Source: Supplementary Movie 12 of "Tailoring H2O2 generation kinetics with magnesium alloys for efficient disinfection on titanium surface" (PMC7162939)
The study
The authors join titanium to magnesium alloys (pure Mg, Mg-3wt%Zn or Mg-3wt%Ca), so that electrons from the degrading alloy can reduce oxygen to hydrogen peroxide at the titanium surface. They test these pieces on E. coli and on zebrafish embryos.

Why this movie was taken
It belongs to a set of four (Movies 11 to 14: a control and three Ti-Mg alloy systems) filming the beating heart of Tg(cmlc2:EGFP) embryos at 72 hours post-fertilization (hpf). EGFP (green) marks cardiac tissue. By the listed order this one should be the Ti-Mg-3wt%Zn group; the file carries no label, so the exact treatment is inferred. In the methods, embryos were exposed from 6 hpf for 2 h in embryo water with the metal piece, then examined later. Single panel, one fluorescence channel. Frame interval, playback speed and scale are not given; there is no printed clock or scale bar.

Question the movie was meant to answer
How does the heart look and beat at 72 hpf in an embryo exposed earlier to this metal system?

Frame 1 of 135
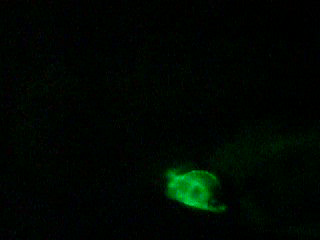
The embryonic zebrafish heart is a two-chambered pump: the atrium receives venous blood and passes it through the atrioventricular canal to the ventricle, which ejects it into the outflow tract. Pacemaker cells at the venous pole normally start each beat, and calcium-triggered sarcomere shortening then spreads through the atrium, pauses at the canal and crosses the ventricle. The cmlc2 promoter drives EGFP in cardiomyocytes, so the reporter shows the muscle wall, while blood and endocardium stay dark.

The exposure at 6 to 8 hpf fell in gastrulation, before a heart existed. Peroxide, released metal ions or alkalinity could therefore have affected cardiac progenitors and their later migration or looping; the movie probes the lasting result, not an acute effect on beating.

At 72 hpf this embryo has formed differentiated myocardium, confined to one compact heart. A thin wall arches around a dimmer interior, and brighter muscle surrounds a dark spot, probably blood-filled lumen or the canal seen through overlapping walls. A narrow extension at one end may be an inflow or outflow pole, or part of a chamber wall seen edge-on. The chambers overlap too much for me to name them securely, and one frame cannot reveal the beat phase, rhythm or any defect.

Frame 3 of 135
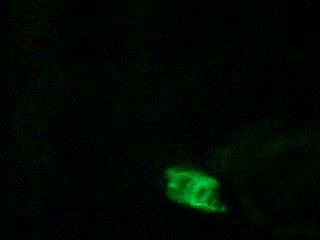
The heart is beating, and its two chambers change shape in opposite directions. The thin wall that bowed outward in the first frame is drawn in by the next, too fast to resolve, while a dark cavity opens in the neighbouring chamber and that chamber's far wall bulges outward. By the current frame the far wall has already pulled back in, although the cavity is still visible, so the neighbour is probably starting to contract while the thin wall has barely begun to re-expand.

The thin, distensible wall and its place beside the narrow extension suggest that this chamber is the atrium, emptying into a relaxed ventricle; the extension, which hardly moves here, would then be the anchored venous pole. That assignment is provisional.

The ring was already visible inside the arched outline in the first frame, so it is not simply the collapsed thin wall. It may be the atrioventricular canal seen nearly end-on, or overlapping walls. Its lumen narrows to an oval by the current frame. Its brightening at collapse probably comes from shortened, thicker muscle lying edge-on, not from changed expression.

Such large changes between frames mean that sampling is coarse relative to the beat, so rate and conduction delay remain unknown.

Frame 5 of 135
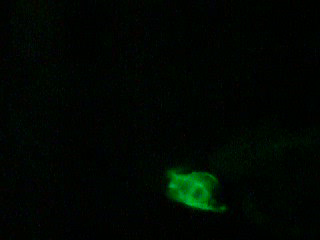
The beat has moved on to its opposite phase: the thin-walled chamber, provisionally the atrium, relaxes and refills after its neighbour, probably the ventricle, has contracted. The ventricle's far wall is drawn in furthest at frame 4 and its dark lumen fades, while the atrial wall bows out progressively over frames 4 and 5. This alternation fits an impulse that reaches the ventricle after the atrium, so one chamber fills while the other ejects, though blood flow itself is not visible.

The ring persists inside the distending atrial outline, which favours the atrioventricular canal, or overlapping walls, over a contracted chamber lumen. It also shifts slightly toward the ventricle. If it is the canal, the contracting ventricle may be pulling it, which would help expand the atrium.

The atrial arch has not yet regained its height in the first frame, so this beat is still incomplete and its length cannot yet be given.

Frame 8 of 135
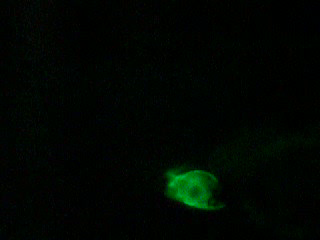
The presumed atrium has gone on filling and is now close to fully stretched, while the neighbouring ventricle has probably passed the end of its contraction and begun to relax. The atrial wall rises a little further by frame 7 and becomes a smooth dome in frame 8. Over the same frames the ventricle's far wall, drawn in furthest at frame 4, moves outward again, so its fading cavity in frame 8 does not mean that it is still emptying.

Over that last step the ring and its dark centre shift toward the ventricle and blur, spreading over the place where the ventricular cavity had shown. A canal drawn toward the ventricle and swinging across it would do this, and would help stretch the atrium, although overlapping walls moving through focus would look similar. The ring's dimming then reflects position, not lost EGFP.

The narrow extension also changes, its bright tip fading as the dome becomes full, so it is less fixed than it first seemed. That could be inflow muscle beginning to shorten, or tissue leaving focus. The beat has now lasted more than four frames without the contracted state of frame 3 returning.

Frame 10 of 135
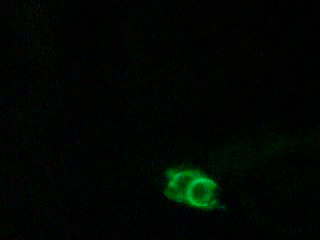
The presumed atrium has contracted again and its neighbour, probably the ventricle, has refilled, so the heart has completed one beat and begun another. The stretched dome of frame 8 has collapsed into a compact, sharply outlined ring, and a dark cavity has reopened in the ventricle, whose far wall now bulges to its most outward position. Atrial shortening probably drives this last filling through the canal, completing a relaxation that had already begun, although flow itself stays invisible.

The ring has moved back toward the narrow extension, as expected if the relaxed, filled ventricle releases the canal. Yet its wall now forms the heart's edge where the dome had been, so it may include contracted atrial muscle; canal and atrium remain hard to separate. The extension is still only a faint tip, suggesting that part of it is atrial or inflow wall drawn inward, or simply lost from focus.

The match to the contracted shape seen just after frame 1 gives this first cycle about eight frames, but some frames repeat the one before, so the count is rough. Contraction still alternates between chambers, but one repeat cannot establish regularity.

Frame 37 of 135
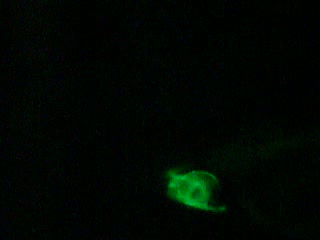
The heart keeps the same working state over these cycles: both chambers still contract alternately, with no visible loss of myocardial EGFP or persistent enlargement. The current frame catches the presumed atrium refilling beneath its thin arched wall while the neighbouring ventricle probably relaxes: its far wall, drawn in furthest near frame 34, is already moving outward again, though its cavity is still small.

The atrium empties faster than it fills: its dome collapses within about two frames, then re-expands over five or more. Rapid sarcomere shortening followed by slower passive filling would explain this.

The ring is wide as the atrium collapses and narrows at once, between frames 20 and 21, while the ventricle is still open; it then stays a small oval as the ventricle closes. Atrial muscle, then canal muscle, squeezing ahead of the ventricle would do this, although overlapping walls remain possible. The extension again fades as the dome peaks, perhaps because inflow muscle shortens first, as it is known to do in zebrafish embryos (PMC3473062).

Atrial collapse recurs about every ten frames, near frames 10, 20, 30 and soon after the dome of each cycle is complete, but coarse sampling leaves small timing irregularities unresolved; without a control, normal function cannot be inferred.

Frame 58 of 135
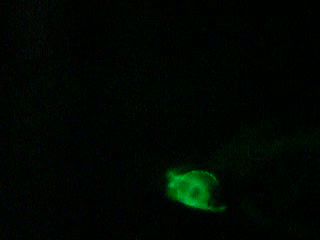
The heart's working state has not visibly changed since frame 37: the chambers still alternate, the atrial dome refills to much the same extent, and the myocardium stays EGFP-positive. In these frames nothing suggests progressive dilation, weakening or arrest, though this view cannot measure output or fine rhythm.

This beat shows the order within a cycle closely. As the presumed atrium's full dome at frame 49 collapses, the ring is broad and diffuse at frame 51, then tightens into a small, sharp circle at frame 52 while the ventricular cavity is open and the ventricle's far wall is still fully out. By frame 53 that wall has pulled in, the cavity is closing and the ring is a blurred oval. By frame 58 the far wall is moving outward again as the atrium nears full stretch.

Contracting atrial muscle, followed by the canal, could squeeze blood forward in this order; canal myocardium is known to conduct slowly, delaying ventricular contraction (PMC8558220). A change in the wall's tilt or focus could also contribute.

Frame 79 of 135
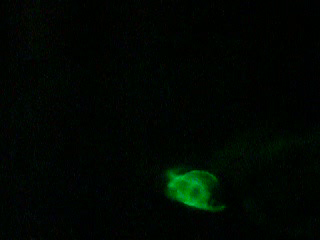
The heart's pumping state has not visibly changed since frame 58. The presumed atrium again refills to a similar dome, and its neighbour, probably the ventricle, is already relaxing: its far wall was drawn in furthest at frame 74 and has moved outward by frame 79. The wall remains EGFP-positive. Full or nearly full domes near frames 49, 58, 69 and 79 put one cycle at roughly ten frames, with no obvious dropped beat. That favours stable pacemaking and conduction, though small irregularities would be missed.

The latest beat supports the sequence proposed earlier. The ring is widest at frame 71, after the dome has collapsed, and has narrowed by frame 73 while the ventricular cavity is still open; only at frame 74 does that cavity close as the atrial outline begins to expand. The delay fits atrial or canal muscle squeezing before the ventricle does. Because the broad ring is sharp this time, its diffuseness at frame 51 was probably blur from motion or focus rather than a property of the canal.

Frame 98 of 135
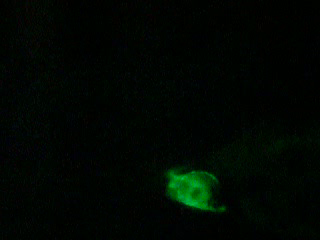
The heart's pumping state has not visibly changed since frame 79: the myocardium remains EGFP-positive and the two chambers still alternate. Similar late-filling shapes appear at frames 79, 88 and 98, so the cycle stays at about ten frames, with no sign of slowing or a dropped beat.

This beat catches the change from filling to emptying. The presumed atrium is nearly full at frame 88. By frame 91 its far shoulder has begun to draw in, the extension has almost vanished and the ring is broad, blurred and displaced toward the ventricle, so atrial contraction has probably just started. The ventricular cavity is hidden at that moment although the ventricle's far wall is moving outward, so the ring is covering it rather than the ventricle closing. One frame later the dome has collapsed into a sharp ring and the ventricular cavity is open.

By frame 93 the ring has narrowed and the ventricle's far wall is already pulling in, with part of the cavity still open. That wall is drawn in furthest near frame 95 and has moved outward again at frame 98, so the small cavity there is probably early relaxation while the atrium finishes filling.

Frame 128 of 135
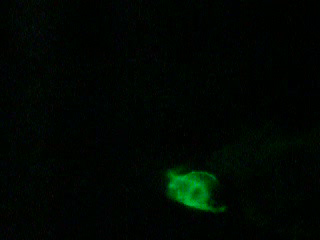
The heart's pumping state has not visibly changed since frame 98. The myocardium remains EGFP-positive, the chambers still alternate, and the presumed atrium is again refilling under a similar arch. Its collapsed, broad-ring phase appears at frames 71, 92 and 122, so the cycle fits about ten frames with no visible slowing, consistent with stable pacemaking and conduction.

The order within the beat also holds. The dome is nearly full at frame 119, starting to draw in at 121 and collapsed at 122, with the ventricular cavity open. In the beat before, the ring tightens from frame 111 to 112 while the ventricle's far wall stays fully out, and only then does that wall pull in. At frame 124 both have happened: the ring is narrow and the ventricle is already shortening. Repetition favours ordered atrial, then ventricular, activation, although the ring could still include overlapping walls.

At frame 128 the ventricle's far wall has moved outward from its innermost position at frame 125, as it had at the similar stage in frame 119, so the small cavity visible here is probably early relaxation.

This embryo thus sustains coordinated beating after its early exposure, but without a control or timescale, subtle changes in rate, size or output cannot be excluded.

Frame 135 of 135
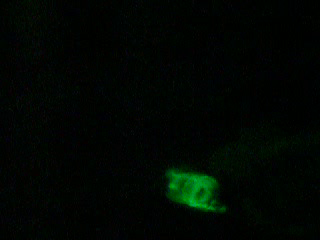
The heart completes one more alternating beat, and its pumping state has not visibly changed since frame 128. The presumed atrium fills to a slightly taller, thin-walled dome at frame 130 while the ring sits toward the ventricle. By frame 133 the atrium has collapsed, leaving the ring sharp beside a wide-open ventricular cavity. At frame 135 the ring has tightened to a small oval, the ventricle's far wall has pulled in and its cavity is fading as the atrial outline widens, so ventricular contraction is under way. This matches the stage near frame 125, again about ten frames per beat.

At frame 130 the ventricle's far wall has moved a little further outward, favouring relaxation while the atrium is nearly full.

Through the end of the movie, this embryo keeps an EGFP-positive, two-chambered heart with ordered contractions. Early exposure therefore did not prevent cardiomyocyte differentiation or coordinated beating here, but one embryo without a control or timescale cannot show that heart rate, looping or output is normal.

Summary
The embryonic heart moves blood by contracting its atrium, then its ventricle; calcium-triggered sarcomere shortening is known to drive both. The cmlc2:EGFP reporter marks cardiomyocytes, so the movie shows muscle wall, not blood or endocardium. Chamber names are provisional. The presumed atrium stretches its thin wall into a dome (frames 8, 79), then collapses within one or two frames as the neighbouring ventricle bulges and its cavity opens (frames 10, 92). A ring of muscle, probably the atrioventricular canal or overlapping walls, narrows while the ventricle is still full (frames 52, 73, 112). The ventricle then shortens quickly (frames 53, 74), and its far wall moves outward again while the atrium is still refilling (frames 37, 79, 98), so it is probably relaxing for much of that time. The movie contains 14 atrial collapses, from near frame 2 to near frame 132, about ten frames apart. Excursion and EGFP signal persist throughout, without visible arrest or progressive dilation, which suggests sustained pacemaking and conduction.

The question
This movie answers the question partly. At 72 hpf, this embryo, presumably exposed to Ti-Mg-3wt%Zn, has an EGFP-positive, two-chambered heart that beats continuously with alternating contractions. Frames 8 and 10 show filling and emptying; frames 49–53 and 71–74 show the order within a beat. The rhythm is steady: about a third of the frames repeat the one before, and between distinct images each beat takes 6.3, with a spread of only 0.2. The embryo in Movie 11, by the listed order the control, takes 6.6, about 4% longer if both were filmed at the same speed; its heart likewise shows a thin arch, a ring and an alternating neighbour. The inferred exposure at 6–8 hpf therefore did not prevent cardiomyocyte differentiation or coordinated contraction here. The movie cannot establish normality: beats per minute need a frame interval, chamber size needs a scale, overlapping chambers hide looping, and one embryo per group cannot show a treatment effect or its absence.

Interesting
First, the narrow extension fades as the dome peaks, just before it collapses, in cycle after cycle (frames 8, 39, 69, 91, 121). Inflow muscle may shorten first; contraction is known to start at the venous pole, near Isl1-positive pacemaker cells (PMC3473062). Confidence is moderate, because focus or wall movement could mimic this; fast light-sheet imaging of calcium with an Isl1 marker would test it.

Second, the ring narrows before the ventricle shortens. Canal muscle may squeeze blood forward and limit backflow, which is prominent in the canal before valve leaflets work (PMC2773122). The order is repeated, but the ring's identity is only moderately likely; imaging the canal in three dimensions with labelled endocardium and red cells would show constriction and backflow.

Third, the ventricle's far wall moves outward before the atrium contracts (frames 4 to 8, 74 to 79). The ventricle may start refilling passively, with atrial contraction adding the last part. Confidence is moderate, because the chambers overlap and only the outline is measured; three-dimensional chamber volumes with labelled red cells, in many treated and control siblings, would test it.

